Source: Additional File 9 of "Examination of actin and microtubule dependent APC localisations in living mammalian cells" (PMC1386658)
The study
The authors express the tumour suppressor protein APC fused to GFP in living mammalian cells and use time-lapse fluorescence microscopy to examine where the protein is found and how it behaves, in cells at different densities.

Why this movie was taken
It shows a transfected COS-7 cell expressing full-length human GFP-APC in a partially confluent culture, so that the cell has both edges touching neighbours and free edges. No drug treatment is described for this movie. It is a single panel with one marker, GFP-APC, shown in inverted greyscale (darker means more signal); untransfected neighbours would not be visible. Widefield fluorescence, 63x oil lens, 37 °C, one frame every 5 s, 60 frames, so about 5 min; no clock is printed. The black arrowheads and arrow were added by the authors to point out regions of interest. The length of the scale bar is not stated for the movie; the bar in the corresponding figure is 10 µm.

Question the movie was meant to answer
Where is GFP-APC found in a cell with both contacted and free edges, and how does the signal in each region behave over time?

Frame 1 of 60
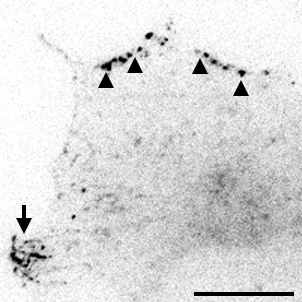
This COS-7 cell is distributing GFP-APC, a very large scaffold protein that binds β-catenin and axin, microtubules and the plus-end protein EB1. In other cells, APC particles travel along microtubules, partly by kinesin-2, and gather at plus ends in advancing protrusions; APC has also been reported at the cortex. Filming every 5 s should separate mobile, microtubule-linked protein from a pool anchored at the membrane, and show whether neighbour contact matters.

At the start, the cell holds two peripheral accumulations that differ in form. Along the arrowhead-marked margin, GFP-APC sits in discrete puncta strung in single file along the cell border, as expected of a cortical pool. This is probably the contacted edge, though an untransfected neighbour would be invisible. At the protruding corner under the arrow, probably a free edge, the protein instead forms short, crossing streaks, suggesting it coats the ends of microtubules converging there. Isolated granules and faint short streaks in the cytoplasm behind this corner could be particles in transit, but one frame cannot show motion. The remaining GFP-APC is diffuse, stronger toward the cell centre, probably largely because the cell is thicker there. The margin between the two accumulations carries little, so APC is enriched locally rather than along the whole edge.

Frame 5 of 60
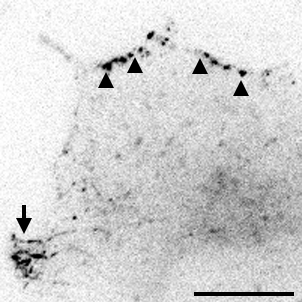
GFP-APC now separates into a mobile and a stationary pool. Near the free corner, the protein lines up along a thin, gently curved track running in from the cytoplasm. Its leading streak advances cornerward about 2 µm in 15 s (if the bar is 10 µm), roughly 8 µm/min, until it nearly meets the cluster, while the more interior part of the track fades. This suggests APC moving outward along a microtubule. The pace is far below the roughly 2 µm/s fast transport the authors report for some APC puncta in other cells, and below their 20 µm/min APC comets, so riding a slowly growing end or slow, interrupted transport is more likely than a fast motor run; with no tubulin marker, the movie cannot settle it. Within the cluster, streaks shorten, realign and change partners every few seconds, as expected if APC coats microtubule ends that slide, bend and turn over.

The border puncta, in contrast, keep their order and nearly their spacing over these 20 s, so APC there is probably held on a fixed cortical scaffold, though exchange of individual molecules would go unseen. The two strongest cytoplasmic granules behind the corner also barely move, so they are not the transit particles I suggested earlier.

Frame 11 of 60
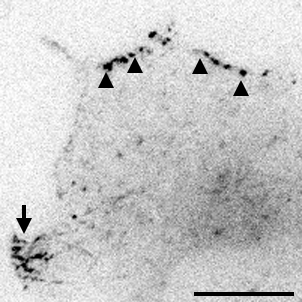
APC continues to decorate the free corner's microtubules in short-lived bouts. The track seen earlier joins the cluster's outermost streak within about 5 s, then fades and breaks up along its inner length. That outer streak itself splits into beads and largely disappears, while at the track's mouth a new oblique streak forms and slants into the cluster. Beading suggests that APC rides as separate particles rather than as a continuous coat. The loss could mean that particles moved on or detached, that the microtubule shortened, or that it left focus.

By the end of these 30 s, other faint lines have appeared, one curving behind the cluster and a longer one deeper in the cytoplasm, so several microtubules probably carry APC in turn. The cluster changes its internal pattern but neither spreads nor advances, so arrival and loss may be roughly balanced.

The arrowheaded border puncta still keep their order, strengthening the case for cortical anchoring. The brightest punctum, at the bend between the two rows, has nevertheless slid about 0.4 µm along the margin since the start (if the bar is 10 µm) while its neighbours moved 0.1 µm or less, so the scaffold itself may be slowly mobile. The strongest granule behind the corner stays put.

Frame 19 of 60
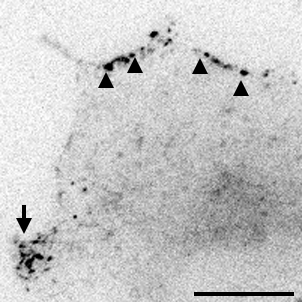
APC is being reorganised within the free corner while new tracks load and clear behind it. About 15 s into this interval, the faint curved track behind the cluster joins an arched streak along the cluster's inner shoulder. By 25 s a decorated line runs from that shoulder almost to the immobile granule, then breaks into beads and fades inward. The changing path suggests that APC successively uses different microtubules, or one that swings sideways, but net flow direction is not clear here.

The outermost streaks weaken and the cluster draws slightly inward, its long crossing streaks giving way to shorter, thicker clumps. So my picture of balanced gain and loss no longer fully holds. Microtubule ends may be shortening or bunching as the corner pulls back slightly, though the membrane is unlabelled.

The three granules behind the corner stay put, even beside a decorated track. The border puncta keep their order, with only slight shifts and some blurring together, as expected of an anchored pool.

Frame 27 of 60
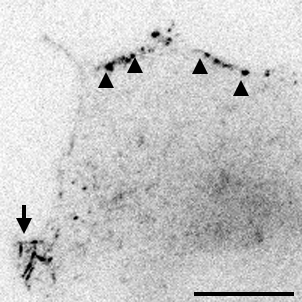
APC in the free corner is redistributing from compact clumps back into long, straight streaks, so the clumping I described was reversible and need not mean lasting microtubule shortening. Over the first 20 s or so, the clumps merge into a thick central streak with a side arm. That streak then resolves into two closely parallel rods slanting toward the tip, while other streaks straighten along the cluster's edges. APC-coated microtubule ends may first have bundled, then slid or splayed apart. A shrink-and-regrow cycle is another candidate: the authors describe APC puncta in another cell merging into one mass as a microtubule shrank, then spreading into a string of beads as it regrew. Fresh APC loading onto neighbouring microtubules could look the same.

Supply routes change too. The track beside the immobile granule disappears within about 15 s, and later an oblique streak forms at the cluster's inner shoulder, then breaks into beads within 5-10 s. A faint line also appears deeper in the cytoplasm, with no clear direction of movement.

The border puncta and the three granules hold their positions to within about 0.15 µm, so this rapid remodelling is specific to the corner.

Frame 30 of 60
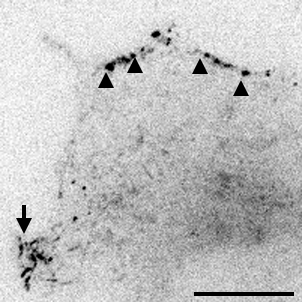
APC in the free corner is turning over patch by patch along its tracks. The two parallel rods lose their link to the central junction within about 5 s, as decoration is lost from their inner side. The outer end of one rod holds in place; that of the other extends about 0.7-0.9 µm further outward in the same 5-10 s (if the bar is 10 µm), curving as it goes, before it breaks into thick pieces. If plus ends face the tip, as is usual in protrusions, inner loss with outward extension fits APC moving outward, or a microtubule growing or sliding that way while its shaft sheds APC, better than a microtubule shrinking from its tip. By 15 s a curved streak again joins this region to the junction, so reloading is quick. The junction's side arm survives throughout, so not every decorated segment turns over equally fast.

Behind the cluster, the beaded streak at the inner shoulder fades as a short oblique streak and a long line entering the cluster's base appear, probably APC loading other microtubules; their direction of travel is unclear.

The border puncta and the granules behind the corner still hold position.

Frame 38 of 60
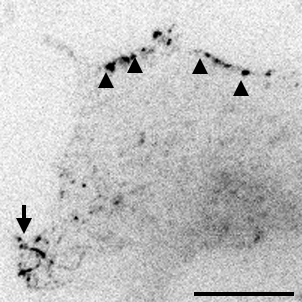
APC in the free corner now marks fewer, more curved tracks, so the microtubules beneath it are probably bending as well as gaining and losing coat. The dense crossing streaks thin out over 40 s, leaving an arched streak on the inner side and another sweeping toward the outer edge around a sparsely labelled centre. The parallel rods are no longer distinct. Just behind, a faint line reaches the cluster's base within about 15 s, then bends into a hook over the next 25 s. This fits a flexible microtubule buckling, though successive loading of different microtubules could mimic it.

Beads line up past the immobile granule toward the cluster's shoulder, where a streak joins it by about 20 s. That streak then fades as a compact clump appears there, which suggests outward delivery without proving it.

The border puncta hold position throughout. The granules stay put too, although one has dimmed.

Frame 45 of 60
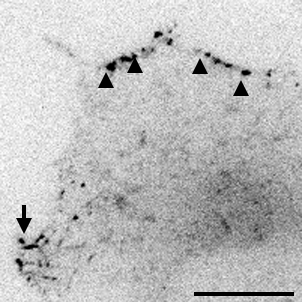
APC in the free corner is being loaded onto, and lost from, several short microtubule segments that meet at shared contact points. Over the first 15 s the inner arched streak flattens into a nearly straight bar, probably a bent microtubule straightening, while a hooked link to the shoulder clump forms and is lost. By 25 s an upright streak joins the bar's inner end to the shoulder. Five seconds later a strong oblique arm also rises from the bar to the shoulder while a stub of the upright one remains, closing a small triangle; after another 5 s the arm dominates and only a spot marks the upright. Because both are decorated at once, APC is probably switching between two crossing microtubules, rather than one stiff filament pivoting, though some swinging cannot be excluded at 5 s sampling. The outer sweeping streak breaks up early, leaving compact clumps at the edge and short, thin streaks inside.

Behind the cluster, the hook vanishes within about 10 s. A longer track loads past the immobile granule by 25 s, suggesting that this route is used repeatedly; its flow direction remains unclear.

The border puncta and the granules keep their positions, so the cortical pool is not drawn into this remodelling.

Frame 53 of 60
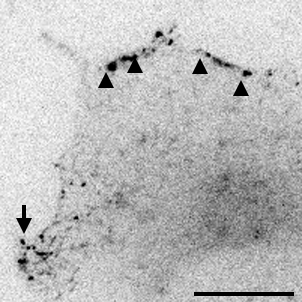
APC is now loading a long microtubule route into the free corner, starting at the end nearer the cell interior. By 10 s a decorated stretch about 1.5 µm long appears just cornerward of the immobile granule, and over the next 10-15 s the label extends along an arch almost to the shoulder clump. By 35 s it reaches that clump, and 5 s later its outer part is still decorated while a stretch toward the granule fades. Filling from the inside and then clearing there first is the clearest hint of outward flow since the early track, though uneven attachment and detachment could look the same. The granule keeps its place, so it may be docked on or beside this microtubule rather than travelling along it.

Inside the corner, the nearly straight bar breaks into beads within about 20 s, leaving compact puncta at the tip. A short oblique streak at the cluster's base then thickens into a new bar as a second long track feeds toward it, so arriving APC may be rebuilding the cluster further inward.

A faint spot also appears on the nearby free margin, while the border puncta stay anchored.

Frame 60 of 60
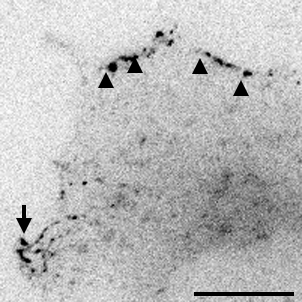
APC now reaches the corner's tip along the route past the immobile granule, strengthening the case for outward delivery. The shoulder clump stretches tipward within 10 s, and by 20-25 s a decorated line runs from the tip to within about 1.5 µm of the granule. The line then bows into an S, probably a microtubule buckling, while beads load a roughly parallel second route. The stretch beside the granule fades by 20-25 s, as expected if its APC had moved on, then is decorated again in the last 5-10 s, so a fresh batch may be loading.

At the tip, separate puncta give way to a thick curved streak by 30-35 s, while the inner bar lengthens, then shortens and loses its feeder track. My suggestion that the cluster was rebuilding further inward therefore does not hold.

The border puncta have kept their order for the whole 5 min, as a cortically anchored pool would, although they have all crept 0.2-1.1 µm the same way along the margin (if the bar is 10 µm), away from the free side. Thus one cell maintains two APC populations: a persistent one at the probable contact that moves only slowly, and one at the probable free edge that is remodelled within seconds, probably on microtubules.

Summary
This COS-7 cell keeps GFP-APC in two main peripheral populations beside a diffuse cytoplasmic pool. Along the probable contact, APC forms rows of puncta that persist for all 295 s, consistent with tethering to a cortical scaffold. At the probable free corner, it coats filament-like streaks, probably microtubule ends, that are remodelled within seconds.

A track fed toward the corner at roughly 8 µm/min by about 20 s, then beaded and faded by 50 s. The corner cluster had drawn slightly inward and clumped by 90 s, and its clumps resolved into parallel rods by 130 s. By 145 s these rods had lost their inner ends, one having extended outward before breaking up, and the crossing streaks had thinned into fewer, more curved tracks by 185 s. Around 210-220 s APC switched between two segments meeting at the cluster's shoulder. From about 230 s it loaded a long route beginning beside a granule, which reached the tip by about 285 s and bowed into an S. Delivery along microtubules, shaft detachment, shrink-and-regrow cycles and microtubule bending together would explain this, but microtubules were not labelled.

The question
Partly answered. GFP-APC is found in puncta along the arrowheaded border, in streaks at the arrowed corner, in scattered granules and diffusely in the cytoplasm. Frames 1, 11, 30, 45 and 60 show the border rows keeping their order, with slow drift and some merging, while the corner changes its pattern in every one of them. The difference in behaviour is therefore clear. Outward supply to the corner is best supported in frames 2-5 and 47-60, but remains an inference. This movie alone cannot show that the streaks lie on microtubules; in a companion movie from the same study, nocodazole removes about nine-tenths of the free-edge signal while most junctional puncta remain, which supports it. It cannot prove that contact causes the stable pattern, because neighbours are invisible, and stable puncta could exchange molecules unseen.

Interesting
1. The border puncta creep 0.2-1.1 µm in the same direction along the margin (if the bar is 10 µm), most at the bend between the rows, whereas the granule nearest the corner moves only about 0.1 µm, so this is not stage drift. My "hold position" was too strong over the whole movie. The corner and part of the free margin appear to withdraw by up to about 0.7 µm the same way, so a slow contraction of the cortex away from the free side could carry the scaffold; a pulling neighbour is another possibility. I am fairly sure of the drift, less of the edge retreat and the cause; labelling actin and both cells' membranes would test it.

2. The corner cluster becomes sparser: its strongly labelled area roughly halves while that of the border does not fall. Display contrast appears to be rescaled as the movie fades, so absolute loss cannot be read, but bleaching alone explains this relative change poorly. Declining microtubule number, APC delivery or corner thickness might. Confidence is moderate. Dual imaging with tubulin and a membrane marker, on unscaled intensities, would separate these.

3. The granule beside the long route stays nearly fixed while tracks repeatedly load past it (frames 31-60), although another granule creeps about 0.7 µm toward the contacted border. It could be a docking site, an adhesion-linked deposit or an unrelated aggregate. Confidence in any function is low. Tubulin and paxillin co-imaging, photobleaching of the granule and nocodazole would help.

